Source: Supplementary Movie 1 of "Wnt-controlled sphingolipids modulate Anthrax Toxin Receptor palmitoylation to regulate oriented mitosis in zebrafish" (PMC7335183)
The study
The authors film dividing epiblast cells in living zebrafish gastrulae, measure the direction of each division relative to the animal-vegetal axis of the embryo, and test what Wnt signalling and membrane lipids (sphingolipids) do in it.

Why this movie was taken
It shows an embryo injected at the one-cell stage with a wnt5a morpholino, to knock down the Wnt5a ligand, without added lipid. The genotype is inferred from the order in which the text cites the movies. Dorsal epiblast cells carry the histone reporter H2A.F/Z:GFP, shown in grey, which labels nuclei and chromosomes and lets chromosome separation be followed at anaphase. Single panel, confocal, animal pole up, so the animal-vegetal axis is vertical. Double-headed white arrows mark division axes. Imaging was at shield stage (about 6 h after fertilization); the methods give z-stacks every 2 min for division movies. No clock or scale bar is visible in the first and last frames.

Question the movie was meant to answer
How are epiblast cell divisions oriented relative to the animal-vegetal axis when Wnt5a is knocked down?

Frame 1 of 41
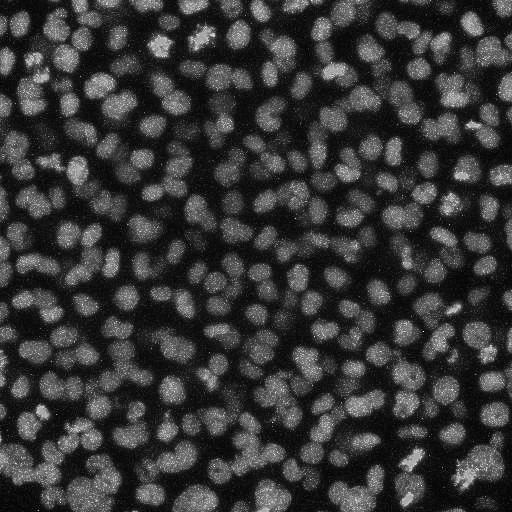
The dorsal epiblast at shield stage is a sheet several cells deep, and in normal embryos it spreads toward the vegetal pole while its cells keep dividing. Earlier work shows that these divisions tend to align with the animal-vegetal axis. Wnt/Frizzled-Dishevelled signalling and the anthrax receptor Antxr2a, with cortical actin, are thought to supply the cue that cortical force generators use to turn the spindle. Here the wnt5a morpholino should lower one candidate ligand, testing whether spindles still find that axis. Histone H2A.F/Z:GFP shows only chromatin, so the spindle must be inferred: it lies perpendicular to the metaphase plate, and the division axis becomes definite when the chromatids separate.

The tissue is proliferating asynchronously. Most cells are in interphase, with smooth oval nuclei that overlap at different depths, while scattered cells hold compact, bright chromosomes. Near the animal side one cell is already in early anaphase, its two chromatid sets just apart, and two neighbours have ragged clumps typical of prometaphase. Some bright bars are metaphase plates, variously tilted and still free to rotate, so they do not give final axes. Others are probably sister sets of finished divisions: two parallel transverse bars on the far side face each other along a line about 15° off the axis. The much larger nuclei at the vegetal edge probably belong to the enveloping layer or yolk syncytium. Knockdown alone has clearly not stopped cells entering mitosis.

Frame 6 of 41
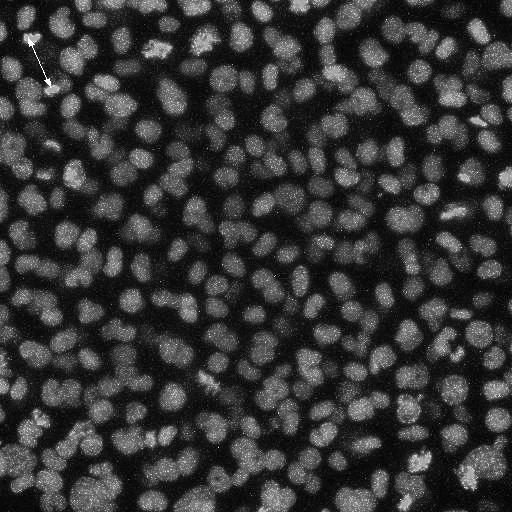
Epiblast cells with reduced Wnt5a are completing anaphase, and the first two clear axes lie fairly close to animal-vegetal. The arrowed cell near the animal side, in early anaphase at frame 1, moves its chromatids apart to roughly three times their starting distance along a line about 25° off the axis. That line barely turns, so its spindle was probably oriented before separation. Just vegetal to it, a second cell holds its plate until its chromatids split between frames 4 and 5, some 10-15° off the axis.

Other cells are still preparing. On the far side of the sheet, ragged chromosomes gather into a plate nearly perpendicular to the animal-vegetal axis, predicting an aligned spindle if it stays put. The two prometaphase neighbours remain unseparated, probably still awaiting complete chromosome attachment. Two divisions cannot show whether Wnt5a is dispensable; residual ligand or another Wnt could supply the cue.

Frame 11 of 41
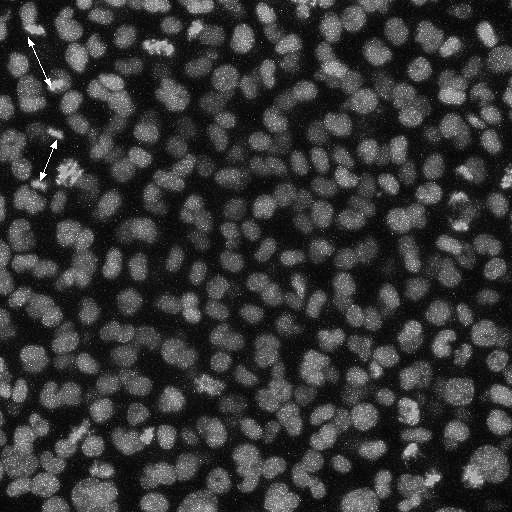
More Wnt5a-depleted epiblast cells pass into anaphase, and most of their axes still lie near animal-vegetal, with one clear exception. The far-side cell predicted to align holds its plate through frame 9, then splits within about 5° of the axis. Before separation its plate rocks and broadens, so its spindle was probably still being adjusted.

Of the two prometaphase neighbours, one separates between frames 8 and 9 about 12° off the axis, but the line between its sets opens to about 25° by frame 10, after which its vegetal chromatids become hard to follow. The other forms a plate nearly perpendicular to the axis and waits. The second arrowed division also opens slightly, from 10-15° to about 20°, and tilts opposite to the first. An axis can therefore still turn after chromatids part, and here both turns lead away from animal-vegetal.

Near the vegetal margin, a cell separates obliquely, about 40° off, so alignment is not uniform. That could reflect weakened Wnt5a input, local crowding or normal scatter, which this embryo alone cannot distinguish. Beside the second arrowed division, another cell condenses its chromosomes, so mitotic entry continues.

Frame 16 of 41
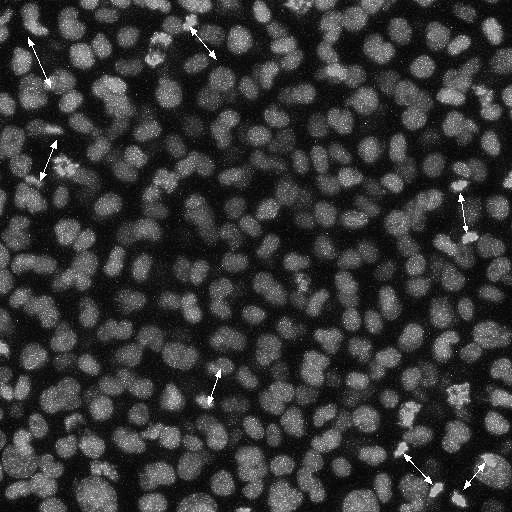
Wnt5a-depleted epiblast cells still divide with an animal-vegetal bias, but the scatter is widening. Seven axes are now arrowed: four lie within about 25° and three near 40°, none close to perpendicular. The prometaphase neighbour that began separating close to the axis is now marked nearer 40°, so its axis seems to have swung farther away, though its vegetal set is too faint to confirm this. Its partner holds a plate through frame 14, broadens, then splits about 15-20° off by frame 16. A mid-vegetal cell separates around frame 14, about 15-20° off.

Two oblique divisions sit close together at the vegetal margin but tilt oppositely, arguing against one shared local direction. Toward the opposite side of that margin, a long-held plate that predicted an axis about 45° off splits between frames 15 and 16, and its sets part nearer 25-30°, so this spindle probably turned toward animal-vegetal as anaphase began. Spindles may be following individual cell shape or crowding, or a weakened polarity cue; so few divisions cannot tell.

Nearby, a large nucleus resolves into ragged prometaphase chromosomes. Beside the second arrowed division, chromosomes form an open rosette, perhaps a prometaphase ring seen end-on, with its spindle pointing through the sheet for now.

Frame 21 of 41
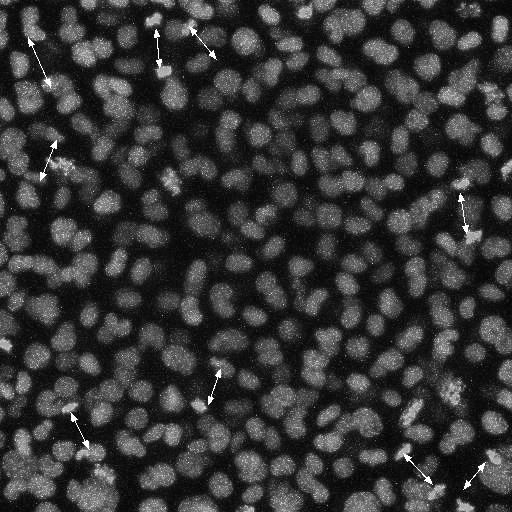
Wnt5a-depleted epiblast cells gain two more arrowed axes fairly close to animal-vegetal, so the bias persists: of nine arrowed axes, six lie within about 25° and three near 40°. The partner of the two prometaphase neighbours began separating about 15-20° off, but its chromatids swing past the axis as they move apart and settle 5-10° on the other side. Anaphase axes are therefore not always fixed; cortical pulling or cell elongation could turn the spindle late. Near the vegetal margin, the cell that began anaphase around frame 15 is now arrowed, about 25° off, its sets fully apart.

Beside the second arrowed division, the chromosome rosette flattens into a ragged, roughly transverse band, as if its spindle is tipping into the sheet plane toward animal-vegetal. In contrast, a vegetal cell's rocking plate, and a new one several nuclei across the sheet from the rosette, predict strongly oblique spindles. Their rotation is unfinished, so they will test whether the scatter widens.

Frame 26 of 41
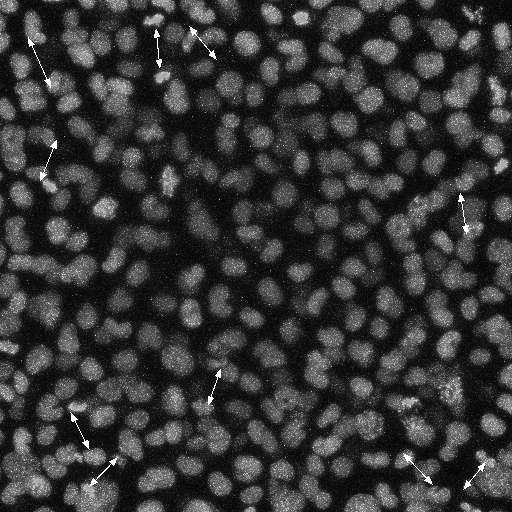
Wnt5a-depleted epiblast cells can still turn their division axes toward animal-vegetal around anaphase onset. The clearest case is the vegetal cell whose rocking plate predicted a strongly oblique axis: its plate tips about 20-25° toward transverse by frame 23, broadens, and by frame 26 splits into two sets lying about 20° off the axis, a total turn of nearly 40° that overturns the prediction. Cortical pulling on astral microtubules probably turned it, using residual Wnt5a, another cue or cell shape.

The former rosette divides too. Its transverse band opens into a ring at frame 22 and parts over frames 23-24 within about 15° of the axis. The animal-side set fades at once while the vegetal set stays bright, so this division probably tilts through the sheet; it is not arrowed.

Other cells do not converge. Near the vegetal margin, ragged chromosomes separate about 45° off, so of ten arrowed axes six lie within about 25° and four near 40-45°. The oblique plate across the sheet from the former rosette has tightened into a bar almost parallel to animal-vegetal, now predicting a nearly perpendicular division. The earlier far-side division's chromatids are decondensing as its daughters leave mitosis.

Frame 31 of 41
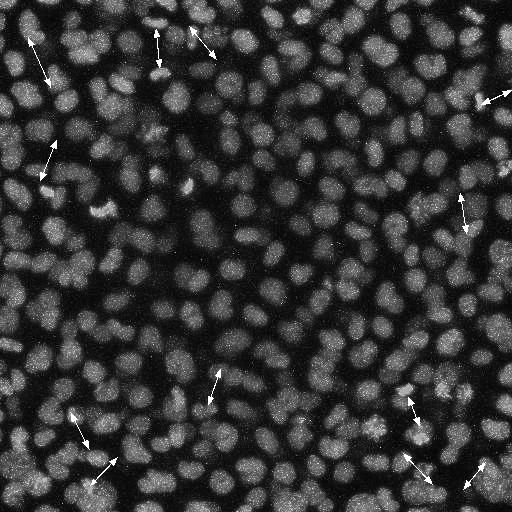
Wnt5a-depleted epiblast cells now include divisions that depart strongly from animal-vegetal. The cell whose bar-like plate predicted a nearly perpendicular division largely fulfilled it: the plate broadens through frame 29, then splits into sets that move apart about 70° off the axis, so unlike the vegetal cell it was not turned in time. At the far-side margin, another plate held roughly lengthwise along the axis broadens at frame 28, separates at frame 29 and is arrowed at about 65°. The large prometaphase nucleus at the vegetal side also resolves into two masses almost side by side, though its size suggests it might belong to the enveloping layer.

The vegetal cell that turned late keeps its axis about 20° off as its chromatids separate. Of twelve arrowed axes, seven thus lie within about 25°, four near 40-45° and one at about 65°. A bias with wider scatter fits weakened but not absent cueing, or normal variation; without a control, one cannot choose. Nearer the animal side, another cell has aligned a transverse plate, predicting alignment.

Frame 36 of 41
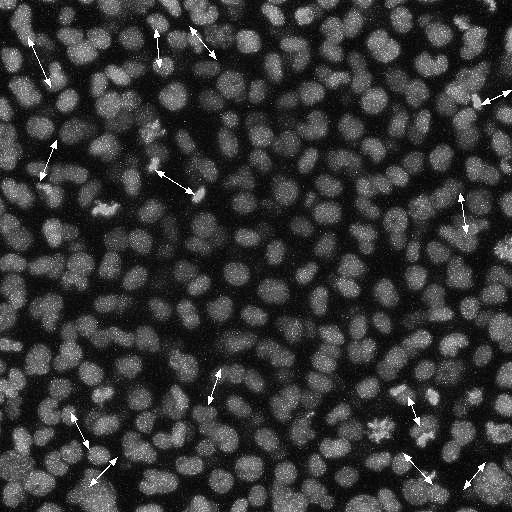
Wnt5a-depleted epiblast cells keep producing strongly oblique divisions, though one turns partly back during anaphase. The cell first separating at about 70° now moves its chromatids farther apart while their line swings to about 57°, where it is arrowed. Cortical pulling or cell elongation may rotate the spindle late, but here too little to reach animal-vegetal. Of thirteen arrowed axes, seven lie within about 25°, four near 40-45° and two at about 57-65°.

At the far animal edge, an oblique plate broadens at frame 34 and splits by frame 35, its sets nearly 60° off and still unarrowed. The vegetal pair of side-by-side masses moves to nearly twice its spacing, confirming anaphase almost perpendicular to the axis, also unarrowed. A separate interphase nucleus persists beside it, so overlap probably explains the apparent large size, weakening the enveloping-layer suggestion.

Nearby, a nucleus condenses into a rosette of radiating chromosome arms, typical of prometaphase, perhaps seen down its spindle. The animal-side cell holds its transverse plate, rocking slightly without separating, so its predicted alignment remains untested.

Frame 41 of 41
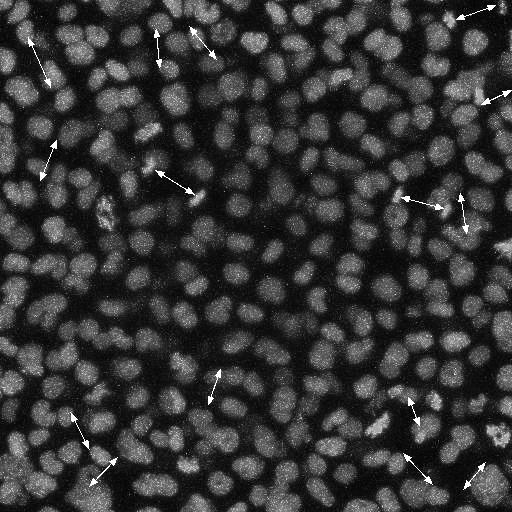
Wnt5a-depleted epiblast cells now add two arrowed divisions far from animal-vegetal. At the far animal edge, the sets that parted nearly 60° off have swung farther away and are arrowed about 70° off. In mid-sheet on the far side, a plate held lengthwise splits over frames 37-38 and is arrowed about 75° off. Of fifteen arrowed axes, seven lie within about 25°, four near 40-45° and four at about 57-75°. Small axes remain commonest, but fifteen with this spread cannot be told from random in-plane directions, so neither a residual bias nor lost cueing is established.

The cell expected to align holds its transverse plate, which broadens at frame 40; at frame 41 its chromosomes lie in two arcs stacked within about 5° of the axis. The same hollow figure came just before wide separation in other cells here, so this is probably early anaphase and its predicted alignment is being met, although its axis may still turn.

The rosette near the vegetal margin becomes an oblique bar, supporting an end-on spindle that tipped into the sheet plane and now lies about 45° off. An animal-side prometaphase cell compacts its chromosomes into a plate predicting roughly 25°. A nucleus at the far vegetal side condenses into a ring, so cells still enter mitosis.

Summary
Zebrafish epiblast cells normally divide while their sheet spreads. Earlier work links a bias toward the animal-vegetal axis to Wnt/Frizzled-Dishevelled signalling, Antxr2a and cortical actin, which guide the forces turning the spindle. Here Wnt5a should be reduced, yet cells keep entering mitosis asynchronously and separating chromatids throughout. The sheet itself hardly advances: nuclei drift vegetally by about a quarter of their diameter overall. At the stated 2-min interval, 41 frames would span about 80 min, but several cells take 13 or more frames from condensed chromosomes to anaphase. That would be nearly half an hour, probably slow for these cells, so frames are a safer clock than minutes.

From frames 1 to 21, six of nine arrowed divisions lie within about 25° of the axis and three near 40°. By frame 26 another divides about 45° off, a vegetal cell turns and divides about 20° off, and an unarrowed rosette cell divides close to the axis. From frames 28 to 41, four arrowed divisions lie about 57-75° off, and one unarrowed vegetal cell divides almost perpendicular to the axis. Some anaphase axes keep rotating as chromatids part, toward or away from animal-vegetal, so neither the metaphase plate nor first separation always predicts the final axis. One animal-side cell is probably beginning a well-aligned anaphase at the end.

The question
The movie answers partly. After Wnt5a knockdown, division axes are widely scattered: of fifteen arrowed, seven lie within about 25° of animal-vegetal, four near 40-45° and four at about 57-75° (frame 41). Frames 11 and 21 show the better-aligned early divisions; frames 31, 36 and 41 show the strongly oblique ones. Randomly directed in-plane axes would put about five in each 30° range; the count here is seven, five and three, which does not differ clearly from random. Companion movies from the study, whose conditions are not labelled, show both extremes: in Supplementary Movie 2 all fourteen arrows lie within about 36° (mean near 18°, against 38° here), whereas in Supplementary Movie 3 eighteen arrows span almost the full range. Axes here are thus more scattered than the tightest alignment these cells can reach. That fits weakened orientation cueing, but no movie is an identified control, knockdown is not measured, and not every division is arrowed. It cannot establish that Wnt5a loss caused the scatter.

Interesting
1. Scatter grows with time among arrowed divisions: all nine axes arrowed by frame 21 are within about 45°, whereas four of the next six are about 57-75° off. An early cue may fade, or tissue geometry may change. Confidence is low, given the numbers, the different positions of late divisions, and two late unarrowed cells that separate near the axis. Compare timed, position-matched divisions across control and morphant embryos, correcting for embryo rotation.

2. Axes turn late, but not always toward animal-vegetal. One vegetal cell turns nearly 40° toward it (plate to sister sets, frames 21-26) and another axis shifts from about 70° to 57° (31-33), yet a third opens from about 12° to 25° (9-10) and a fourth from about 58° to 70° (35-38). In Xenopus epithelium, planar spindle rotation stops once anaphase begins (PMC3332010), so turning during separation here may reflect cell elongation or cortical pulling. The rotations are fairly certain, their cause is not. Image spindle and membrane together, then perturb dynein or cut astral microtubules by laser.

3. Some rosettes become bar-like plates in the sheet plane (frames 16-21, 36-41), and the first then divides close to animal-vegetal though apparently tilted in depth (22-24). Spindles may first point through the sheet, then tip into it by a control separate from animal-vegetal alignment. Confidence is moderate; reconstruct spindle poles in 3D, with and without Wnt5a.

